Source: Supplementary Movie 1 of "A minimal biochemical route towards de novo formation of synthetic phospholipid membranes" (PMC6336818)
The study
The authors work in a cell-free system. They ask whether water-soluble, single-chain precursors can be joined into two-chain phospholipids without pre-existing membranes. One precursor is a fatty acyl adenylate, which the soluble mycobacterial enzyme FadD10 can make; the other is a lysolipid carrying a reactive amine.

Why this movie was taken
It belongs to the first tests of the chemistry, using ready-made synthetic dodecanoyl-AMP (compound 1) and amine-functionalized lysolipid 2, with no enzyme listed. An aqueous solution of 1 mM dodecanoyl-AMP and lysolipid 2 was placed on a glass slide at 37 °C. There are no cells. Single greyscale panel; no dye or fluorescent marker is mentioned, and it looks like transmitted light, though the microscopy mode is not stated. Frames are 15 s apart. The description says imaging covered 30 min; the printed clock runs from 15:00 to 30:00, read as min:s. A white scale bar is shown, but its length is not given.

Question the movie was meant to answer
Does the appearance of the solution change while the two precursors are together, and if so, when and how?

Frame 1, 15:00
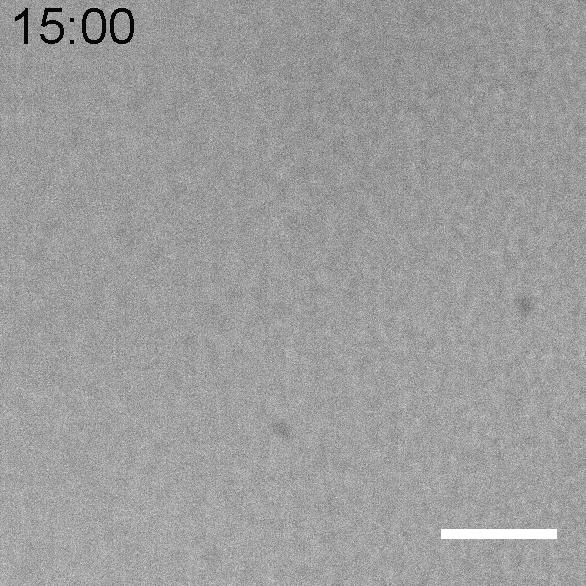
The system is a cell-free mixture of two water-soluble, single-chain amphiphiles that could build a membrane lipid by joining together. Dodecanoyl-AMP carries a 12-carbon chain activated as an acyl-phosphate anhydride, and lysolipid 2 carries one chain and a reactive amine. Attack of the amine on the acyl carbon should release AMP and leave an amide-linked, two-chain phospholipid. In cells, FadD10-type enzymes make such adenylates from fatty acid and ATP, and the acyltransferases that complete phospholipids are mostly membrane-embedded; here the ready-made adenylate bypasses both, so the test is whether chemistry alone suffices. Single-chain amphiphiles with large headgroups generally stay as monomers or micelles, whereas two-chain lipids pack into bilayers, so product formation could show up as a change in physical phase.

At 15:00 the solution is still essentially uniform, with no vesicles, droplets or filaments resolved. Two faint, blurred dark spots are probably out-of-focus debris, though small early aggregates cannot be excluded. This does not mean the reaction has not begun: if the clock counts from mixing, product may already be present, since monomers, micelles and small vesicles lie below the resolution of unlabelled light imaging. Only assemblies large enough to refract or scatter light would register.

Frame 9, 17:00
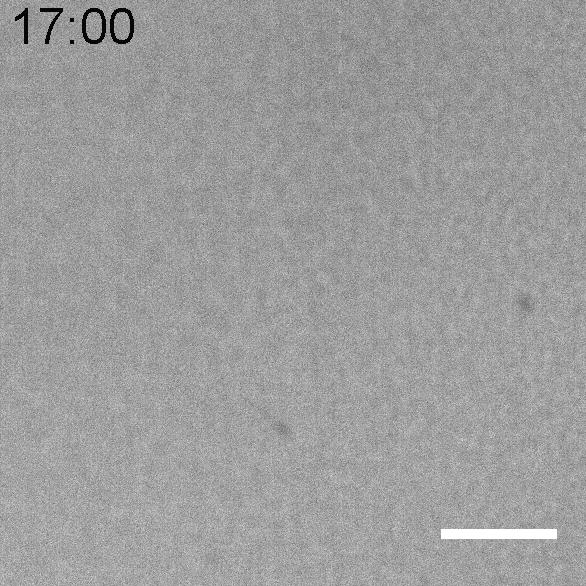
The mixture remains optically uniform from 15:00 to 17:00, so any phospholipid made so far has not assembled into structures large enough to resolve. The two faint spots neither move nor grow over these two minutes. Freely suspended micron-scale lipid aggregates would be expected to jiggle and drift by Brownian motion, and to enlarge if product were feeding them, so this strengthens the reading that the spots are fixed debris on the glass or in the optics.

The quiet interval fits two situations that these frames cannot separate: amine and adenylate may be coupling slowly, or coupling may be well under way with the two-chain product held in mixed micelles with unreacted lysolipid and dodecanoyl-AMP, or in vesicles too small to see. In other surfactant–lipid mixtures, single-chain amphiphiles keep bilayer-forming lipids in micelles until the lipid fraction rises far enough, so a lag before visible membranes would not be surprising here.

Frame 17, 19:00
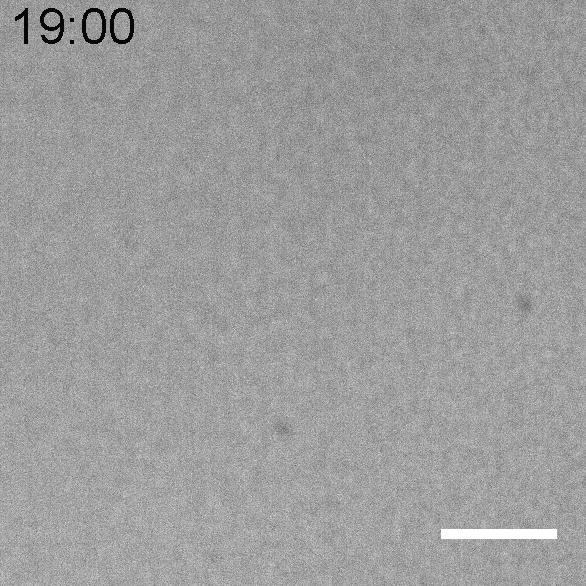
The mixture shows no visible change between 17:00 and 19:00: no vesicle, droplet or filament appears, and the two fixed spots hold their place and size, as debris would. If the two-chain phospholipid is accumulating, it is still held in assemblies too small or too weakly refracting to see, or too little has formed.

The added two minutes lengthen the silent phase without separating slow coupling from hidden product. They do show that no micron-scale lipid phase is building up gradually in this focal plane; a steady coarsening of aggregates would probably have given a growing scatter of fine, moving specks by now. If membranes do become visible later, the timing will therefore probably reflect when enough product has built up to leave the micelles or cluster, rather than when the first amide bonds formed.

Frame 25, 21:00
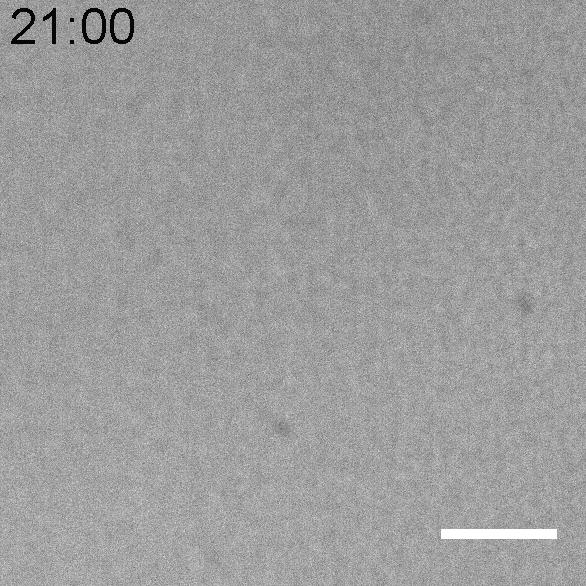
The mixture still shows no resolved membrane or droplet at 21:00, so the silent phase now spans at least six minutes of the recording. Any amide phospholipid made so far probably remains in mixed micelles or in assemblies too small to see. The two fixed spots are unchanged. The only hint of structure is a very faint, slanted, elongated shadow at 20:45, slightly above the noise, and nothing exceeds the noise at 21:00. It could be an out-of-focus object passing through, but it cannot be counted as assembly unless it returns or grows.

The continuing clarity also bears on a side reaction: acyl adenylates can hydrolyse in water, here releasing dodecanoic acid and AMP. No fatty-acid droplets or crystals are clearly visible, although this does not exclude hydrolysis, because the acid could stay dissolved or be taken up by lysolipid micelles.

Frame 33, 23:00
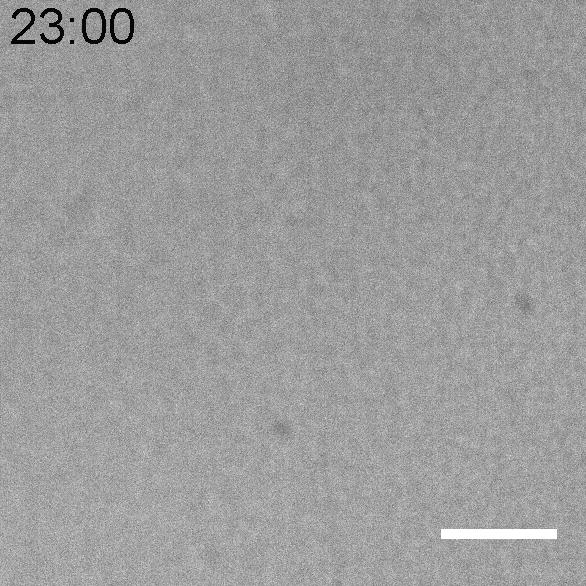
The mixture still holds no population of lipid assemblies at 23:00, but one freely suspended, elongated body now passes through the otherwise clear solution. It is visible in every frame from 21:45 to 23:00, drifting toward the left edge by nearly two scale-bar lengths in 75 s. It is about half a bar long where it is best focused at 22:15, and it turns and blurs from frame to frame, as a tumbling rod or flake would when carried by flow and Brownian motion through a shallow focal plane. The faint streak at 20:45 may have been the same body further back. The two debris spots do not move.

Its identity is open. It could be a lipid aggregate, a flake or crystal of dodecanoic acid released by hydrolysis, or a stray fibre. Being single and not joined by others, it does not show that two-chain product has begun to leave the micelles. The rest of the field remains at the noise level, so eight recorded minutes have passed without visible assembly across the solution.

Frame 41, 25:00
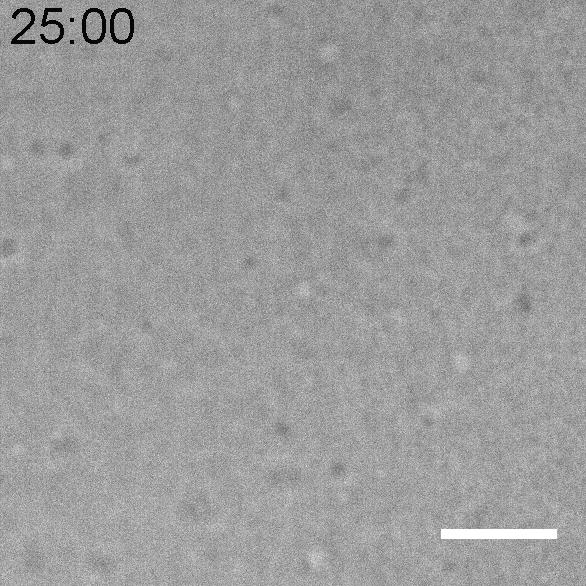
The mixture has left its silent phase: small particles, probably lipid assemblies, now populate the solution. The lone elongated body turns bright at 23:15 and reaches the left edge at 23:30. Independently of it, about five faint specks appear in separate parts of the field at 23:45, and the visible number then roughly doubles every 15 s until 24:30, reaching many dozens by 24:45–25:00. The specks arise in all parts of the field together, which argues against a front sweeping in from one side. Most change position between frames while the two debris spots stay put, so they are freely suspended. Some look dark and others bright, probably because they lie at different depths relative to focus.

After almost nine minutes without a population, this rise within about a minute suggests a threshold. Two-chain phospholipid has probably accumulated until micelles can no longer hold it, so it separates into a new phase and small assemblies grow or cluster into view. New membrane might also speed coupling by concentrating both precursors, but the frames cannot test that. Nor do they show whether the particles are vesicles, lipid aggregates or droplets of hydrolysed dodecanoic acid; no membrane outline or lumen is resolved.

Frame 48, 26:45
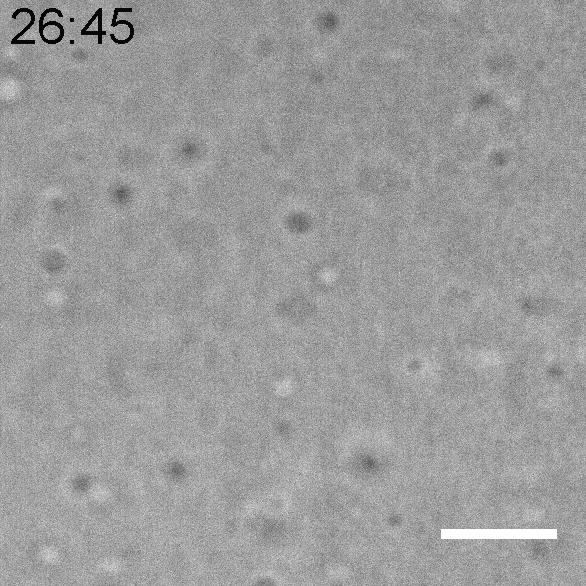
The lipid assemblies are multiplying and growing: between 25:00 and 26:45 fine specks are joined by larger, higher-contrast round bodies, while the two debris spots stay put. Clearly visible bodies rise about threefold, and small ones remain, so this is not simply many small assemblies being exchanged for a few large ones. Two small discs with a defined edge are present by 25:15, about a sixth of the scale bar wide; by 26:15–26:30 the largest are nearly a quarter. At 26:15 one shows a thin dark rim around an interior with about half the rim's contrast. This is the first outline suggestive of a vesicle, though a defocused droplet could look similar.

Continued coupling is probably feeding two-chain phospholipid into new and existing assemblies, which may also take up micellar lipid or fuse. No merger is seen, and most bodies move too far in 15 s to follow individually, so larger ones drifting into focus may contribute.

Their roundness indicates a fluid phase shaped by surface tension or a closed, flexible membrane. It argues against crystals of pure dodecanoic acid, which melts near 44 °C, above the 37 °C used here, but mixed acid–lipid droplets or vesicles remain possible.

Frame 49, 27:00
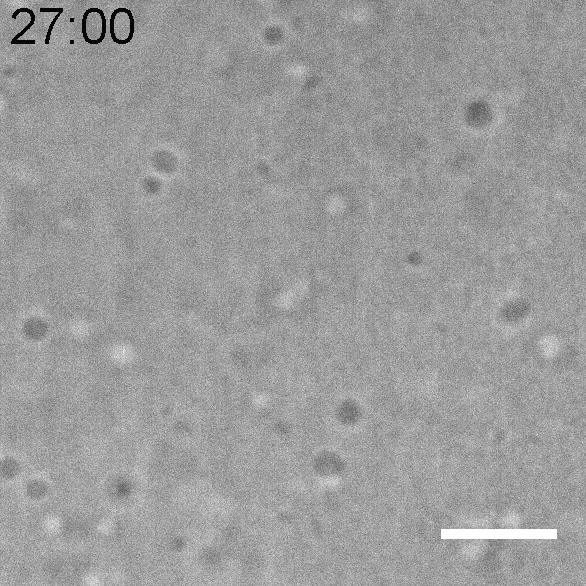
The lipid assemblies persist as a freely suspended population, with no clear rise in number or size over these 15 s, so the abrupt appearance near 24:45 has given way to slower maturation. Several bodies now show crisper edges and fairly even, dark interiors, with diameters of about a fifth to a quarter of the scale bar. Similar sizes were already present at 26:45, so the sharper look may only mean that more bodies lie near focus.

Two round bodies sit almost side by side with a visible gap, and another is oval. The oval could be two assemblies overlapping in depth, a pair joining, or a soft membrane deforming; no fusion is resolved.

The filled appearance does not strengthen the vesicle reading from the 26:15 rim: dense droplets, multilamellar lipid or vesicles with unresolved walls could all look like this. Nearly all bodies have changed position, through Brownian motion and perhaps fluid flow, so individual growth cannot be measured.

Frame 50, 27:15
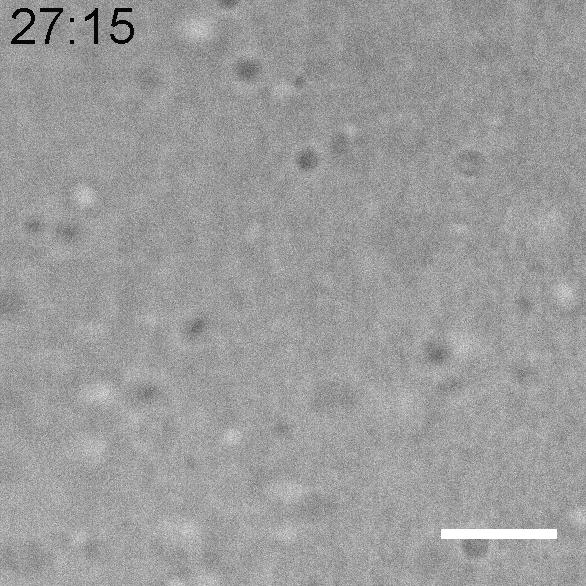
The lipid assemblies persist as a suspended, mobile population with no clear net growth over these 15 s. Nearly every body has changed place, and fewer look crisp and dark, probably because the larger ones drifted out of focus rather than dissolved, since many blurred bright and dark bodies remain at other depths. The close pair and the oval body from 27:00 cannot be traced, so neither separation nor fusion can be claimed.

One round body in the upper right now shows a faint, incomplete rim: two dark arcs on opposite sides of a paler band. It is about as wide as the larger filled discs at 27:00, so rimmed and filled bodies may be the same kind of object at different focal depths. Because the outline is broken and weak, it adds little to the rim seen at 26:15. A vesicle enclosing watery solution would fit, but so would a defocused droplet or two blurred bodies overlapping in depth.

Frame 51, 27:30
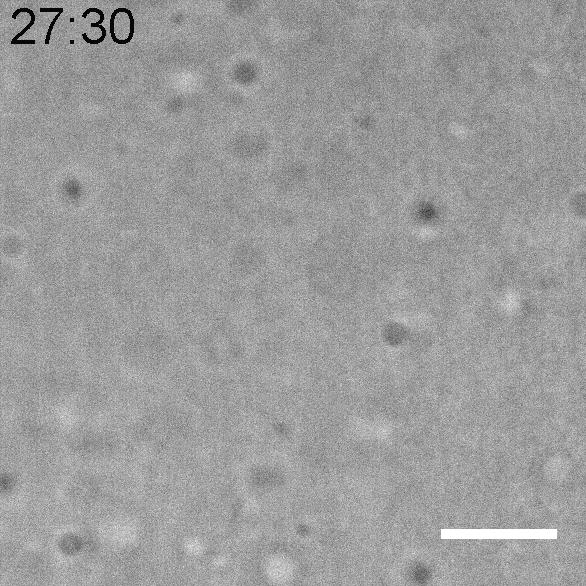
The lipid assemblies remain a suspended population with no clear net growth over these 15 s, so the system still seems to be maturing slowly after its abrupt phase separation. Nearly all bodies have changed place, and the rimmed one from 27:15 can no longer be identified. A dark body near the top lies almost where a similar one lay at 27:15 and may be the same object.

Two discs, one right of centre and one at lower left, now show sharp, round edges around a fairly even interior, about as dark as the larger filled discs at 27:00. They are about a fifth of the scale bar wide, also matching those bodies. A similar size across different objects suggests that growth has slowed or is too slow to register within 30 s. Their filled look does not favour vesicles over droplets; lipid-dense bodies, multilamellar vesicles or slightly defocused vesicles could all give it.

Some dark bodies have a bright neighbour, in differing directions, so one-sided optical shading is unlikely to explain all these pairs. They are probably assemblies at different depths, passing or loosely clustered; no fusion is seen.

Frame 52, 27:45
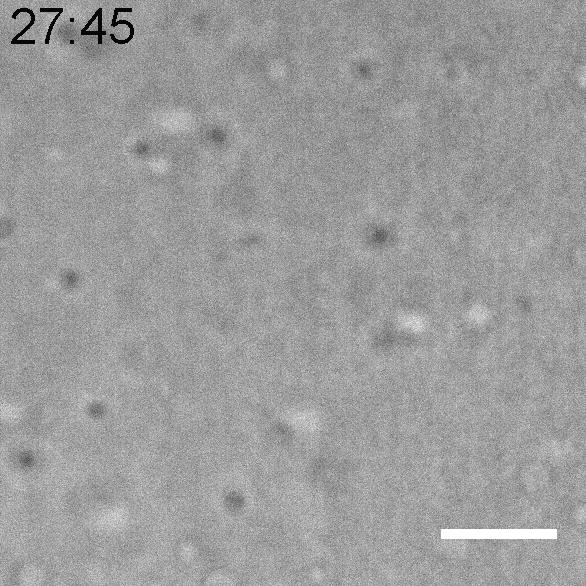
The lipid assemblies remain a freely suspended population with no net growth or loss that stands out from the turnover between frames, so slow maturation continues. About ten compact dark bodies are visible at 27:45, alongside broader, paler ones, and nearly all have new positions. This turnover does not require assemblies to form or dissolve: if they are about a micron across, Brownian motion in water at 37 °C would carry them several diameters in 15 s, including out of focus.

The sharpest disc, below centre, is again about a fifth of the scale bar wide. The lack of a clear size increase since 27:00 fits coupling that has slowed as precursors run down, but also new product going into small, unresolved assemblies. No rimmed outline is clear now, so the vesicle reading gains no support. Elongated bright patches are probably defocused bodies overlapping in depth; neither clustering nor fusion can be established.

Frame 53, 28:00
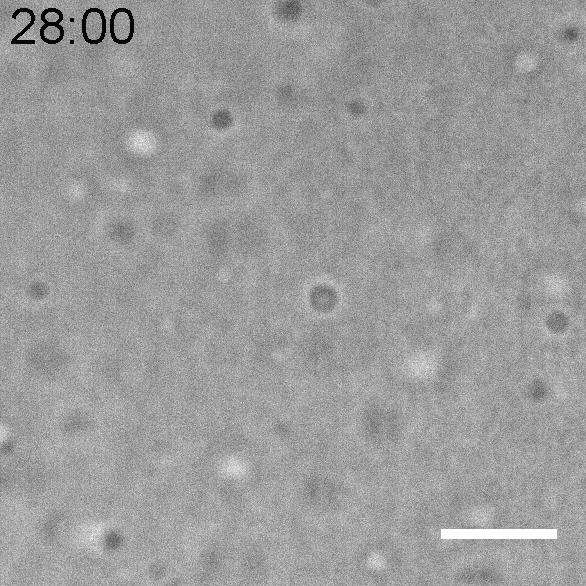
The lipid assemblies remain a mobile, suspended population, with about a dozen compact dark bodies against roughly ten at 27:45, a difference too small to separate from turnover through the focal plane. Several broad, faint patches show that more assemblies lie out of focus.

The most informative body is a round one near the centre, with a dark rim, a paler middle and a bright halo outside. It is the third rimmed outline, after 26:15 and 27:15, and is about a quarter of the scale bar wide, against roughly a fifth or less for the filled discs nearby. This supports a vesicle in which two-chain phospholipid encloses a watery interior, but only modestly: its interior is still darker than the solution, and a droplet slightly out of focus can produce the same concentric pattern.

It probably drifted into view, since no precursor is visible there at 27:45, so its larger width does not demonstrate growth. No fusion is seen.

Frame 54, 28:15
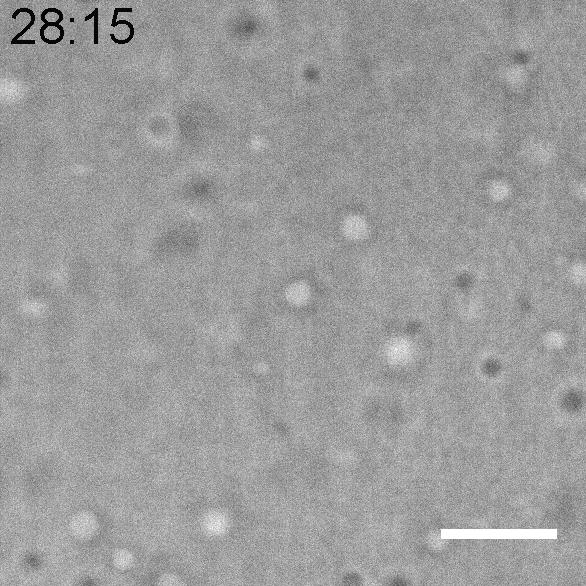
The lipid assemblies remain suspended and mobile, and the main change is in how many look bright. Roughly a dozen bright bodies are present at 28:15, several compact and sharp-edged, where most at 28:00 were diffuse, while about ten compact dark bodies remain and the two debris spots hold their place. A mass change in composition within 15 s is unlikely. More probably, a single population is redistributing in depth, since a weakly refracting sphere can switch between dark and bright across focus.

The larger bright discs are about a quarter of the scale bar wide, matching the rimmed body at 28:00, so growth is not evident. One lies about a body-width from that position and could be the same object, but 15 s is too long to be sure.

A body at upper left shows a dark centre inside a broad bright ring, probably a defocus pattern. This is a further reason not to treat rims as proof of a membrane-bound lumen. No fusion is seen.

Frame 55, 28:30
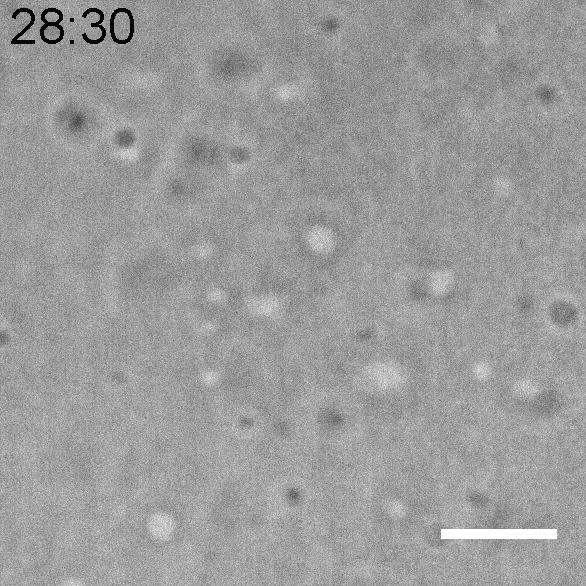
The lipid assemblies remain dispersed and mobile, with no clear net growth or loss over these 15 s. The prominence of bright bodies at 28:15 has partly reversed: fewer are compact and bright at 28:30, and more than a dozen dark ones, sharp or blurred, are visible. Such a quick reversal supports redistribution in depth rather than a change in composition.

A round body near the right edge shows a dark rim around a paler but still grey interior, the fourth such outline. It again fits a vesicle without excluding a defocused droplet.

The largest well-defined bodies are still about a quarter of the scale bar wide, and much smaller ones persist among them. In other systems, two-chain phospholipids exchange slowly through water because so few dissolve as monomers, so large assemblies would probably not quickly consume small ones, although leftover single-chain amphiphiles could speed exchange. Two elongated bright patches may be overlapping or touching bodies; no fusion is resolved.

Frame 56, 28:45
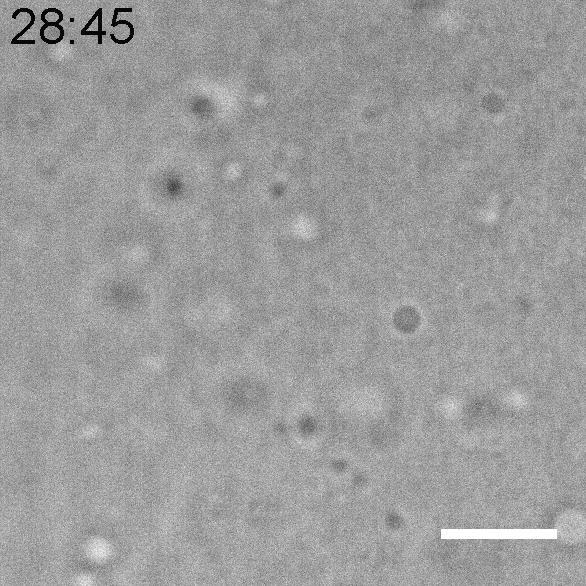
The lipid assemblies persist as a suspended, mobile population with no clear net growth or loss, so the slow phase that followed their abrupt appearance continues. Nearly all have moved or changed focus, while the two debris spots stay put.

One body right of centre now gives the cleanest outline so far: a thin, continuous dark rim around an even grey interior. Its circularity again fits a fluid droplet or a closed, flexible membrane. The interior remains darker than the solution, however. A thin-walled vesicle filled with the same solution should look close to background inside when in focus, so the grey could mean a denser filling, several lipid layers or slight defocus. The rim therefore does not settle vesicle versus droplet.

This body is about a quarter of the scale bar wide, like the rimmed one at 28:30, but cannot be matched to it. A broader bright body at the right edge is blurred and partly hidden, so its width is not evidence of growth. No fusion is seen.

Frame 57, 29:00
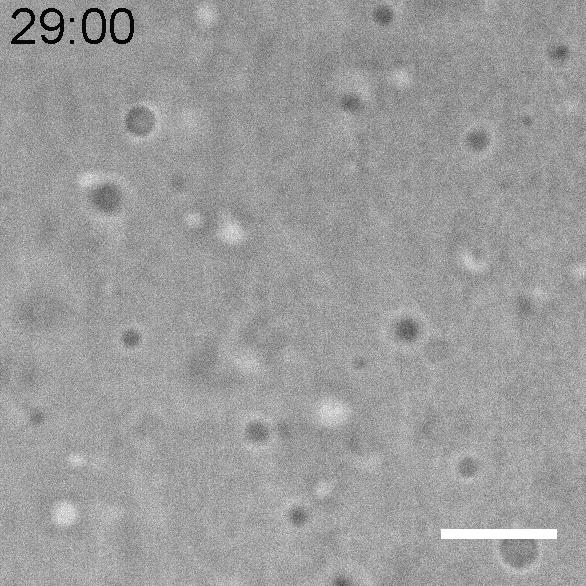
The lipid assemblies remain a dispersed, mobile population, but their size range now clearly extends further. A round body partly hidden by the scale bar has a sharp, thin rim and a pale grey interior, and it is about a third as wide as the bar, against roughly a quarter for the largest well-defined bodies before. It may be the broad, blurred body seen nearby at the right edge at 28:45, which would make that width partly real. Continued lipid uptake or fusion could produce such a body, but one object that probably drifted into focus does not show that the population is growing.

A second rimmed body at upper left is about a quarter of the bar wide. Both have paler interiors than several smaller, filled discs. Solid droplets of one material would probably refract more as they grow, so this modestly favours water-filled vesicles, though focus differences could explain it. No fusion is seen.

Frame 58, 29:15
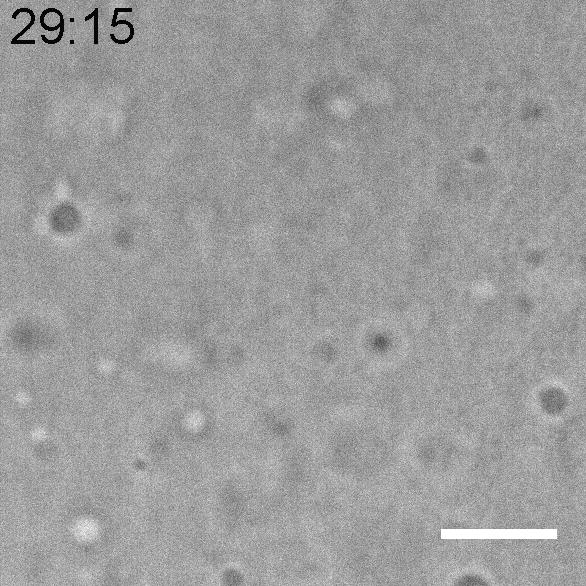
The lipid assemblies remain suspended and mobile, and two of them may now be stuck together. At 29:00, a dark round body at left has a small bright neighbour at its upper left. At 29:15, a similar pair lies about one and a half body-widths away, with nearly the same spacing but the bright partner now directly above. If this is one pair, it drifted and turned as a unit, which would favour adhesion over the chance passing considered at 27:30. Single-chain amphiphiles or local lipid contacts could hold such bodies together, but 15 s is too long to exclude a new encounter. No fusion is seen.

Fewer dark bodies are sharp than at 29:00, while blurred patches remain, so drift through focus is likelier than dissolution. A broad body cut off at the lower edge could be the large one from 29:00, but its full width is hidden. No population growth is evident, and the dark body's filled interior does not advance the vesicle reading.

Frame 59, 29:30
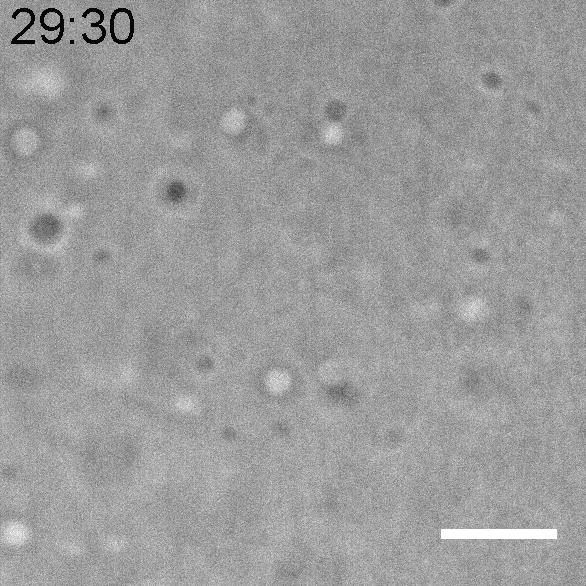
Two of the lipid assemblies may adhere without merging, since the pair at left seems to persist for a third frame. The dark body has moved by less than its own width since 29:15, and its small bright neighbour is still close to its edge, now at its upper right instead of directly above. Brownian tumbling of a joined pair would change the orientation this way while keeping a similar spacing. The centres lie slightly further apart than at 29:15, however, and dark and bright bodies come this close by chance in many frames, so loose proximity is as plausible as adhesion. Toward the top centre, a dark and a bright body lie almost in contact, perhaps the blurred pair nearby at 29:15.

If these contacts are real, the surfaces touch without coalescing for at least 15 to 30 s. Hydrated phospholipid bilayers typically resist fusion, but amphiphile-coated droplets can too.

Compact bright bodies remain numerous, probably through redistribution in depth. The larger sharp bodies remain about a quarter of the scale bar wide, so growth is not evident.

